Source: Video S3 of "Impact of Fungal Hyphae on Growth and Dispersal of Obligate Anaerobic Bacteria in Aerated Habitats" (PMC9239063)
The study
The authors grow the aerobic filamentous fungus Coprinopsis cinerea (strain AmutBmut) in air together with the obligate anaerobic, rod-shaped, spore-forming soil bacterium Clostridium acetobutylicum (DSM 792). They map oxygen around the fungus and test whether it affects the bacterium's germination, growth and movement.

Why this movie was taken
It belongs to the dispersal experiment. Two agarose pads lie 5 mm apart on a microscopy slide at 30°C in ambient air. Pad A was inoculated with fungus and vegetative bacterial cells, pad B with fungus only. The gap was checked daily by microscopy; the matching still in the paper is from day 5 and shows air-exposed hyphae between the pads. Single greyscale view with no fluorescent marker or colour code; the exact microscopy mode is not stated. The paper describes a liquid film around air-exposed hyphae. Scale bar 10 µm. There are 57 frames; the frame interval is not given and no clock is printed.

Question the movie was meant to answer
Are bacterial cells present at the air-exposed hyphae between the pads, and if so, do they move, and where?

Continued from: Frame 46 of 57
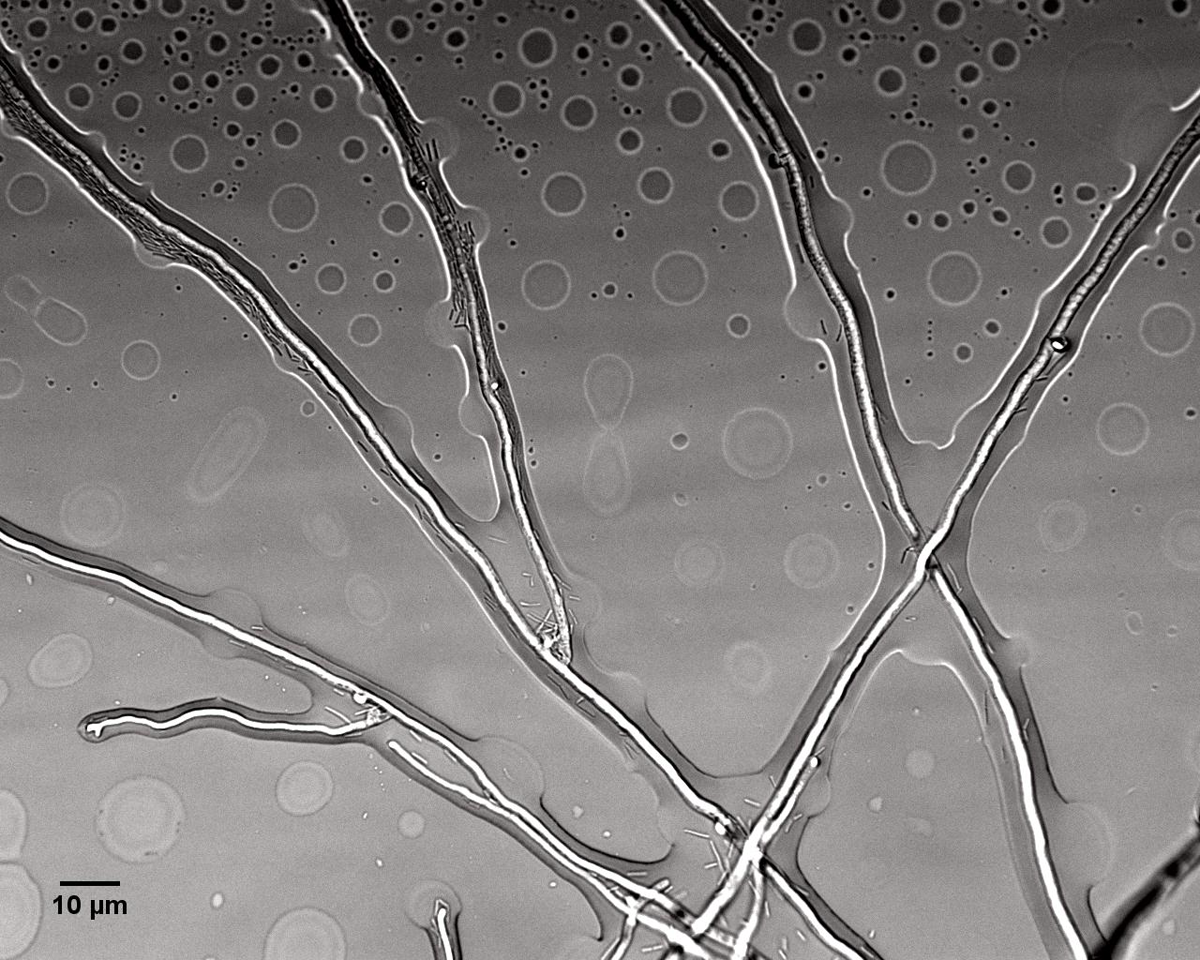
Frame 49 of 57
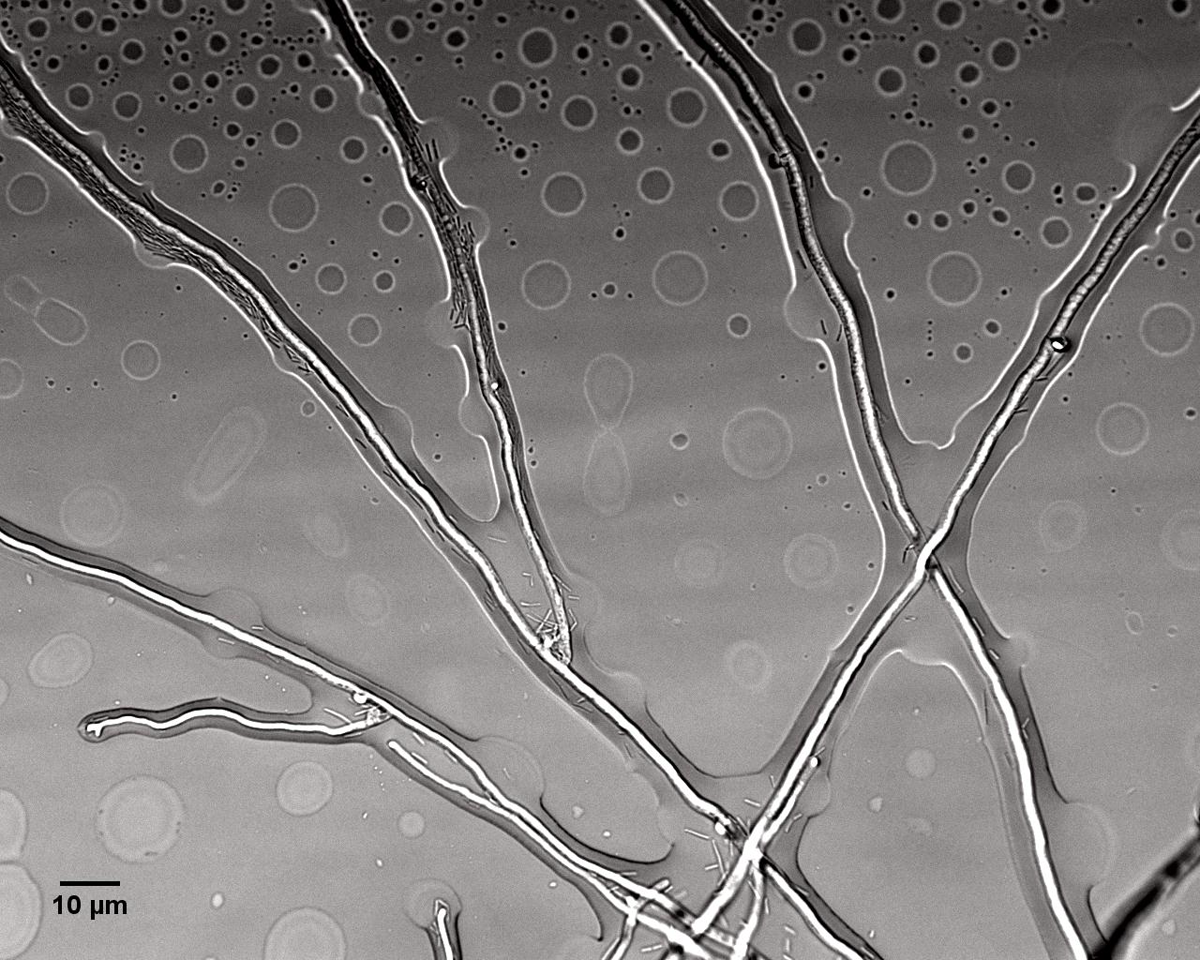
Bacteria in the film along the crowded hypha move in both directions, and several can be followed one by one. One rod advances about 3 µm and draws almost level with the clustered junction; another, farther back, also gains about 3 µm; a third moves 4 µm clear of the packed stretch. Against them, a rod passes through and continues about 3 µm back toward the packed stretch. Beyond the junction a rod sets off about 2 µm toward the broad pool.

This is travel of individual cells, with no net stream: neighbours part, overtake and cross, while the small group just short of the junction stays put. Swimming explains this more simply than a local current, though counter-streams at different depths in the film cannot be fully excluded. In the pool, the rod in open liquid nears the neighbouring hypha. Rods in the wedge above the cluster hold, and the film edges do not move.

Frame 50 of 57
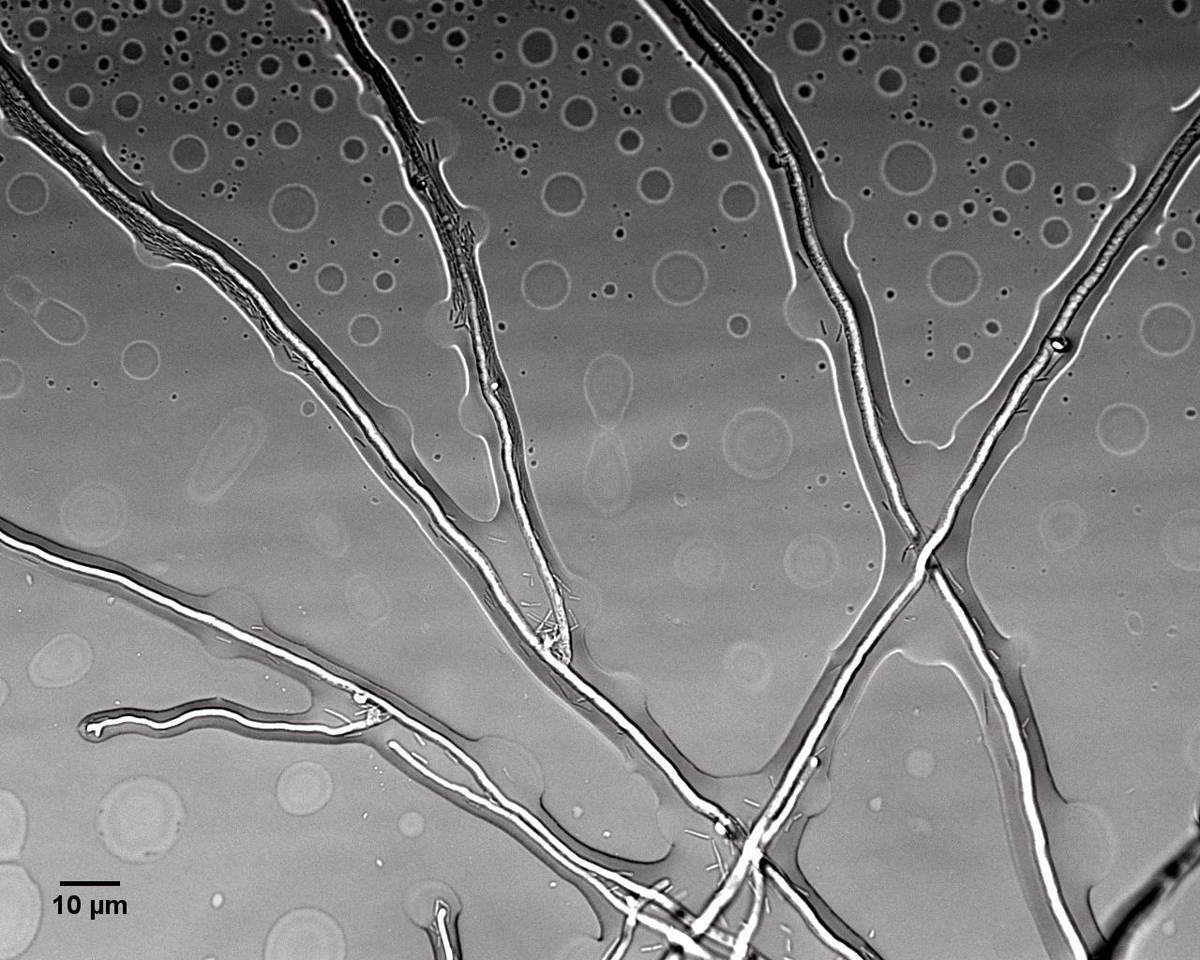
Bacteria along the crowded hypha each advance by a fraction of a cell length in this single step, and not all the same way. The rod that had come up beside the clustered junction creeps on slightly, rods farther back move toward it by up to about 1 µm, and one moves nearly 1 µm toward the packed stretch. Beyond the junction, a rod continues about 1 µm toward the broad pool. The small group just short of the junction stays put, so the whole file is not shifting together.

This fits individual cells swimming along the sleeve. Just past the junction, the slanted rods in the same film largely hold position, as do those in the wedge above the cluster. The wet sleeve therefore holds mobile and immobile cells close together, probably differing in attachment or flagellar activity.

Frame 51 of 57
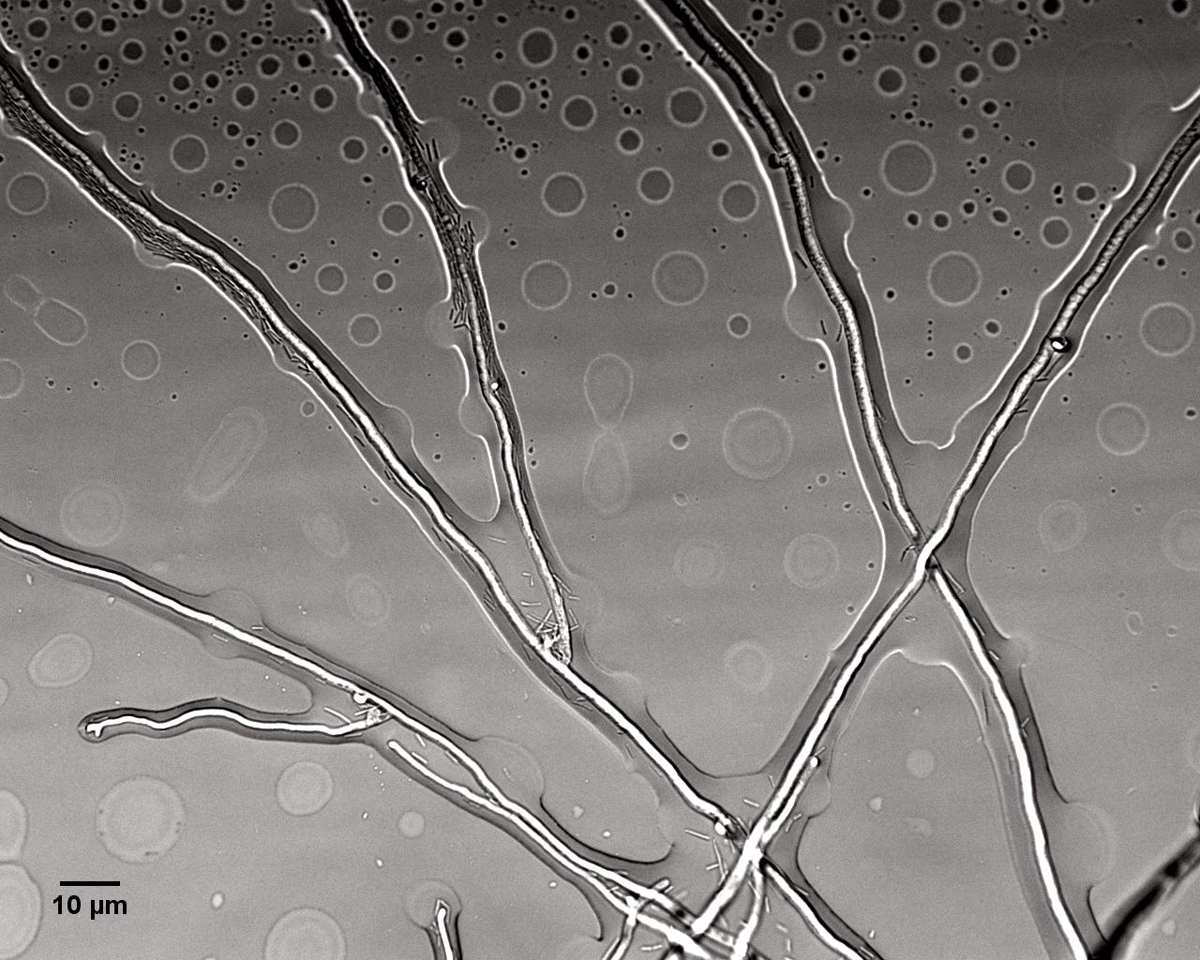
The bacteria on the two hyphae leading down to the crossing mostly stay where they are over this single step. Two rods beside the small bulge in the film keep their spacing and tilt, the lone rods farther up the same hypha shift by no more than about half a micrometre, and the few slanted rods on the other arm hold. The small bent group at the crossing, where cells turned earlier, keeps nearly the same shape. The film edges also hold, so no current is carrying cells through this part of the network.

These rods have free liquid beside them, so crowding is not what keeps them in place; they are probably attached or pinned in shallow film, though one step is too short to rule out slow movement. Along the crowded hypha, by contrast, rods still move by about 1 to 2 µm: some toward the junction, one back toward the packed stretch, and one beyond the junction toward the broad pool.

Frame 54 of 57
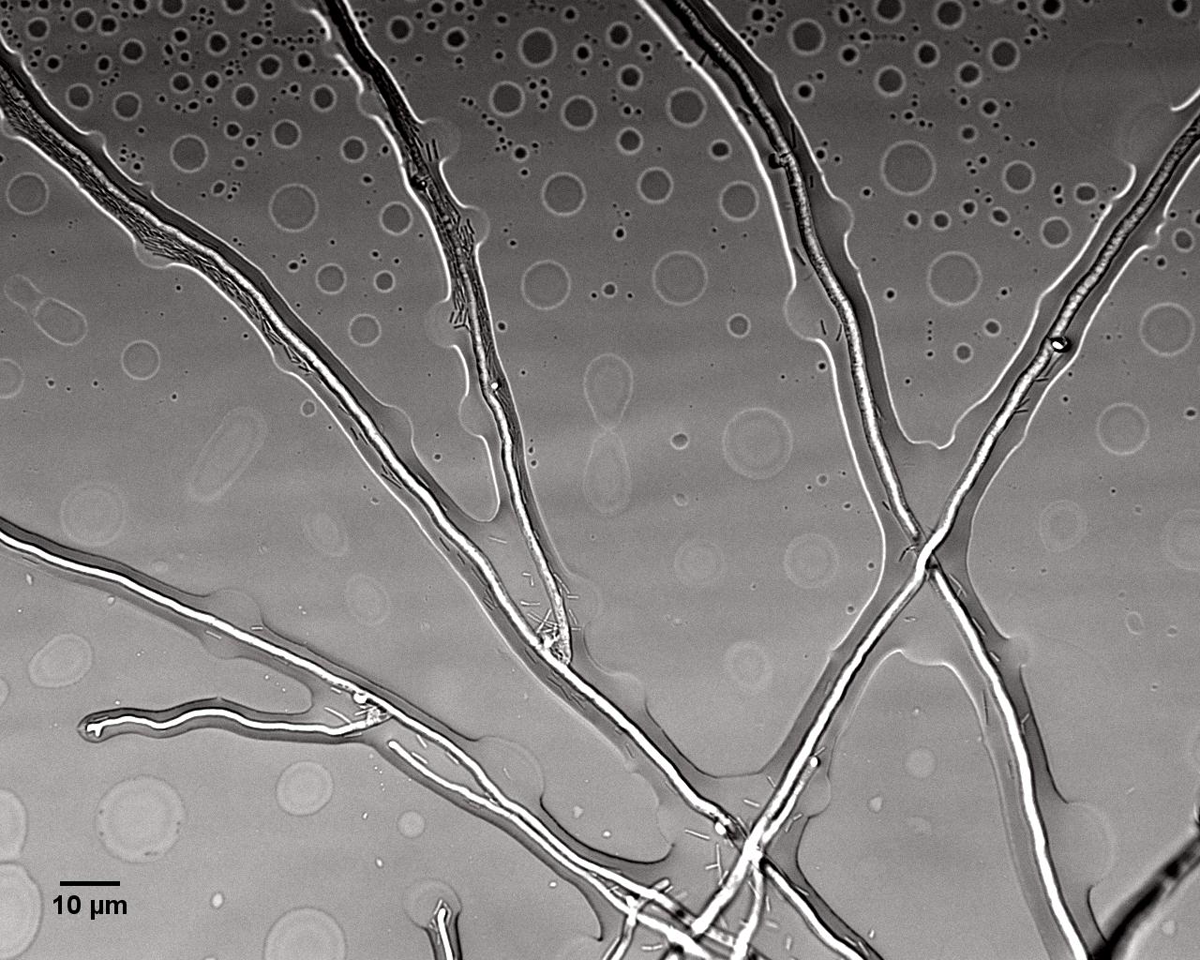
Travelling bacteria keep their headings along the film. Beyond the junction, a rod gains about 3 µm toward the broad pool; a rod that came out of the packed stretch gains about 3 µm toward the junction; and an oncoming rod moves about 3 µm back toward the packed stretch. On the sparsely occupied hypha, a rod covers about 3 µm toward the branch point. The rod that crossed the broad pool has reached the neighbouring hypha and lies close along it, so a cell can leave one hypha's film and reach another through shared liquid.

The rod that drew up beside the clustered junction has nearly stopped, showing that runs can also end. Just past the junction, the rods that lay slanted across the sleeve seem to give way to rods lying more nearly along it, by pivoting or replacement. Most rods in the wedge keep their places, and the film edges hold, so no network-wide current is carrying cells.

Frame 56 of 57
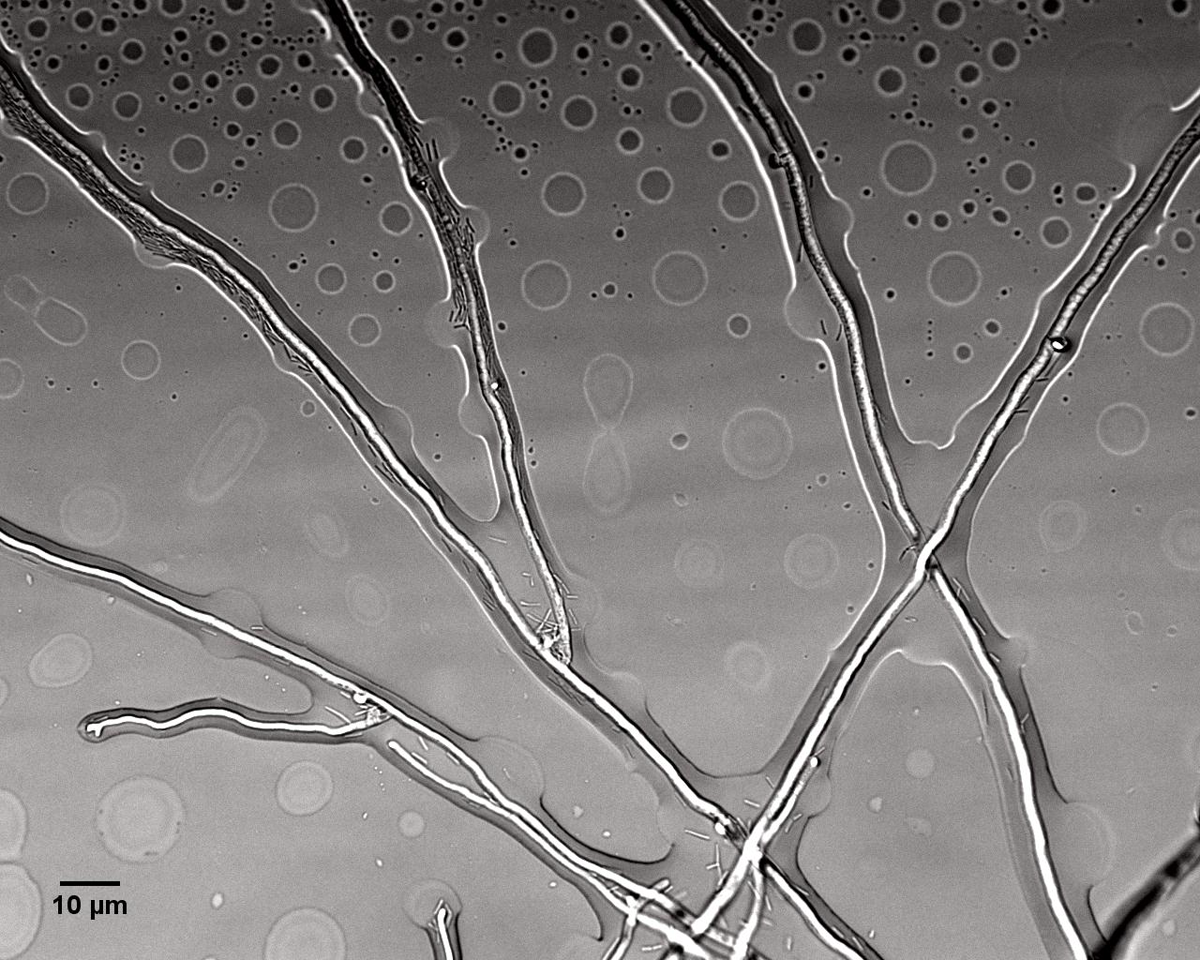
Bacteria continue to travel in both directions, mostly by about half a cell length over these two steps. Between the junction and the broad pool, a rod moves about 2 µm closer to the pool. Before the junction, one rod gains about 2 µm toward it and another moves 1 to 2 µm back toward the packed stretch, and on the sparsely occupied hypha a rod nears the branch point by a similar amount.

Most rods at mixed angles in the wedge above the cluster keep their places. With the film edges also steady, a shared current is unlikely. The film holds still cells, probably attached or pinned in shallow liquid, alongside cells that swim past them. The presence of both in the gap implies earlier transport from pad A. The travel seen here makes swimming a plausible means, but flow or carriage on the fungus could have contributed, and the crossing itself is not captured.

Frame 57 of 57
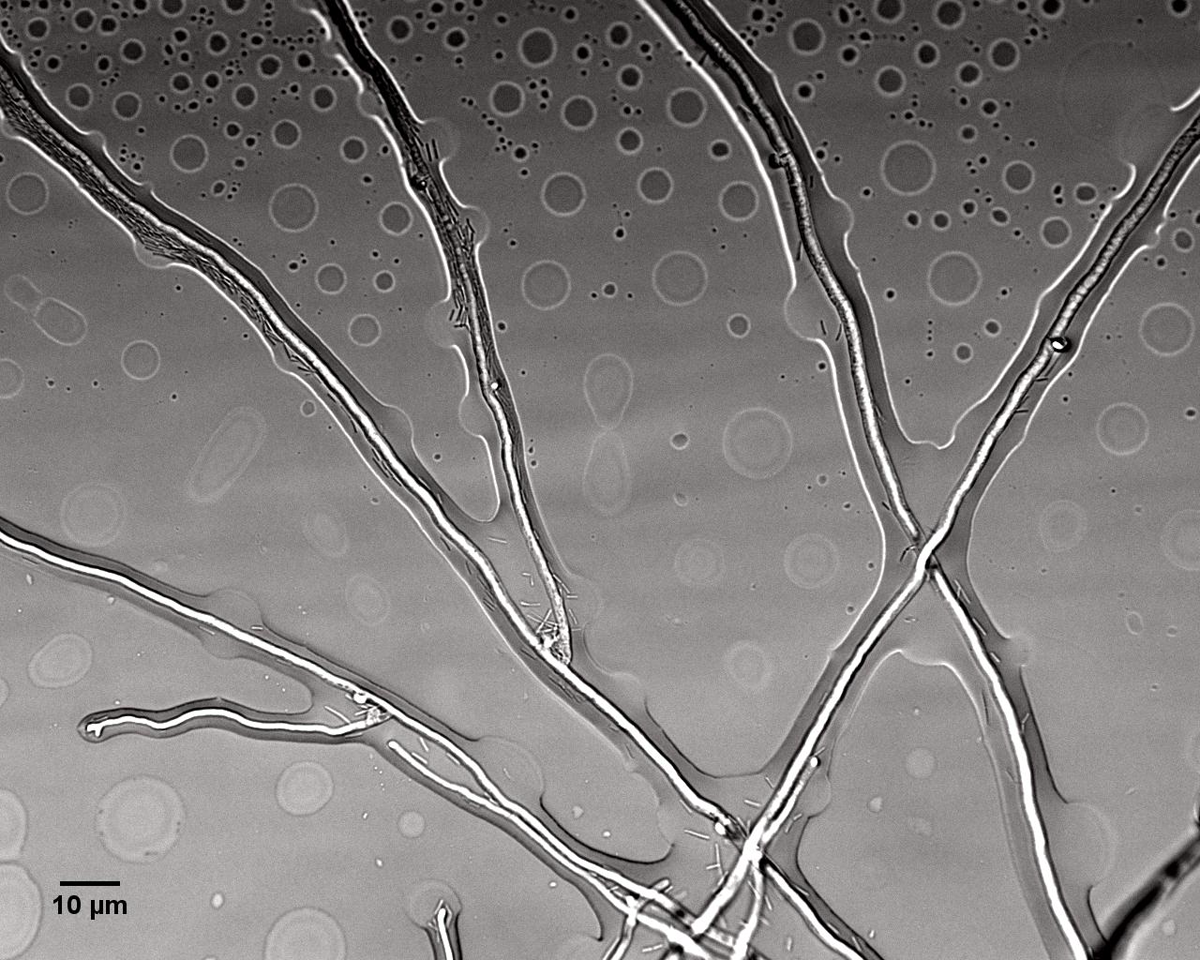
Bacteria are still moving at the end. In this last step a rod beyond the junction gains 1 to 2 µm toward the broad pool, while one before it moves about 1 µm back toward the packed stretch. The isolated rods in the wedge hold place and tilt, and two of the three rods in the loop below the lower branch hold while the newcomer keeps its oblique tilt. Together with the steady film edges, this argues against a shared current.

Overall, the movie shows rods consistent with C. acetobutylicum in a continuous liquid film on air-exposed hyphae. Many run along it for several body lengths, in both directions and past one another; some pivot, and others stay attached or pinned. Such travel in air is best explained by swimming, although flagella and oxygen are not seen. The film could therefore serve as a route from pad A, but which way that pad lies is not shown, and growth and the local oxygen level remain undemonstrated.

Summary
Coprinopsis cinerea hyphae bridge the air gap, and each carries a sleeve of liquid that merges with others at junctions. This gives water-dependent bacteria a continuous wet path. Rods consistent with Clostridium acetobutylicum already occupy it at frame 1: packed parallel to two hyphae, clustered at junctions and sparse elsewhere. No clock or interval is given, so times are frame numbers only.

Through frame 57 the film edges and free hyphal tip hold, yet many rods travel. Along one crowded hypha a rod runs about 28 µm toward a junction (frames 1–25) and another about 23 µm (12–41), while one returns about 20 µm the other way (33–57). Oncoming rods pass each other (7–10, 32–36, 44–49). Rods also exchange between the sleeve and a broad pool, and one crosses that pool to a neighbouring hypha (33–54). Others pivot: a lone rod turns in a film bulge (7–18) and then travels on (from 20), and a pair at the crossing swings as if hinged (10–18). Many remain fixed, especially in the wide film at the junction, probably attached or pinned. Nothing here reports oxygen, growth or viability.

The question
Presence is clear in every frame, although shape alone does not identify the species. Many of these bacteria move, lengthwise along the hyphae and in both directions, covering several to nearly ten body lengths; others pivot or stay still. Swimming is the best explanation: travelling rods rarely step backward, distance grows nearly in proportion to time, oncoming rods pass in one sleeve, and still neighbours and film edges argue against a shared current. Opposing local streams are not fully excluded, because there is no killed or non-flagellated control. Where they go is partly answered: between packed stretch, junctions and pool, with no net direction shown. Which way each pad lies is unknown, and the crossing from pad A is inferred, not seen.

In other work, motile bacteria swim along hyphae in the surrounding liquid layer (Serratia on Mucor, PMC5780524), and on artificial thin films without flow non-motile cells do not disperse on their own (PMC9476585).

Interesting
1. Rods run both ways along one film and turn around or pause. The related obligate anaerobe Clostridioides difficile alternates back-and-forth runs in viscous media (PMC8333305); whether C. acetobutylicum does so here is a guess. I am confident of the two-way runs. Track cells at a known frame rate and compare wild type with a non-flagellated mutant and killed cells.

2. Travelling, pivoting and still rods share the same film (throughout). Attachment, film depth or oxygen damage may differ from cell to cell. I am confident of the difference but not the cause. Add viability and flagellar stains, and compare air with anoxia and oxygen mapping.

3. Junctions and pools both hold and release cells: rods gather in disordered clusters, yet some leave the pool for a sleeve or another hypha (27–57). Junctions may act as switching points in the network. The exchange is clear; its effect on dispersal is a guess. Trace hyphae back to the pads and follow labelled bacteria from day 0, scoring division and the choice of hypha.

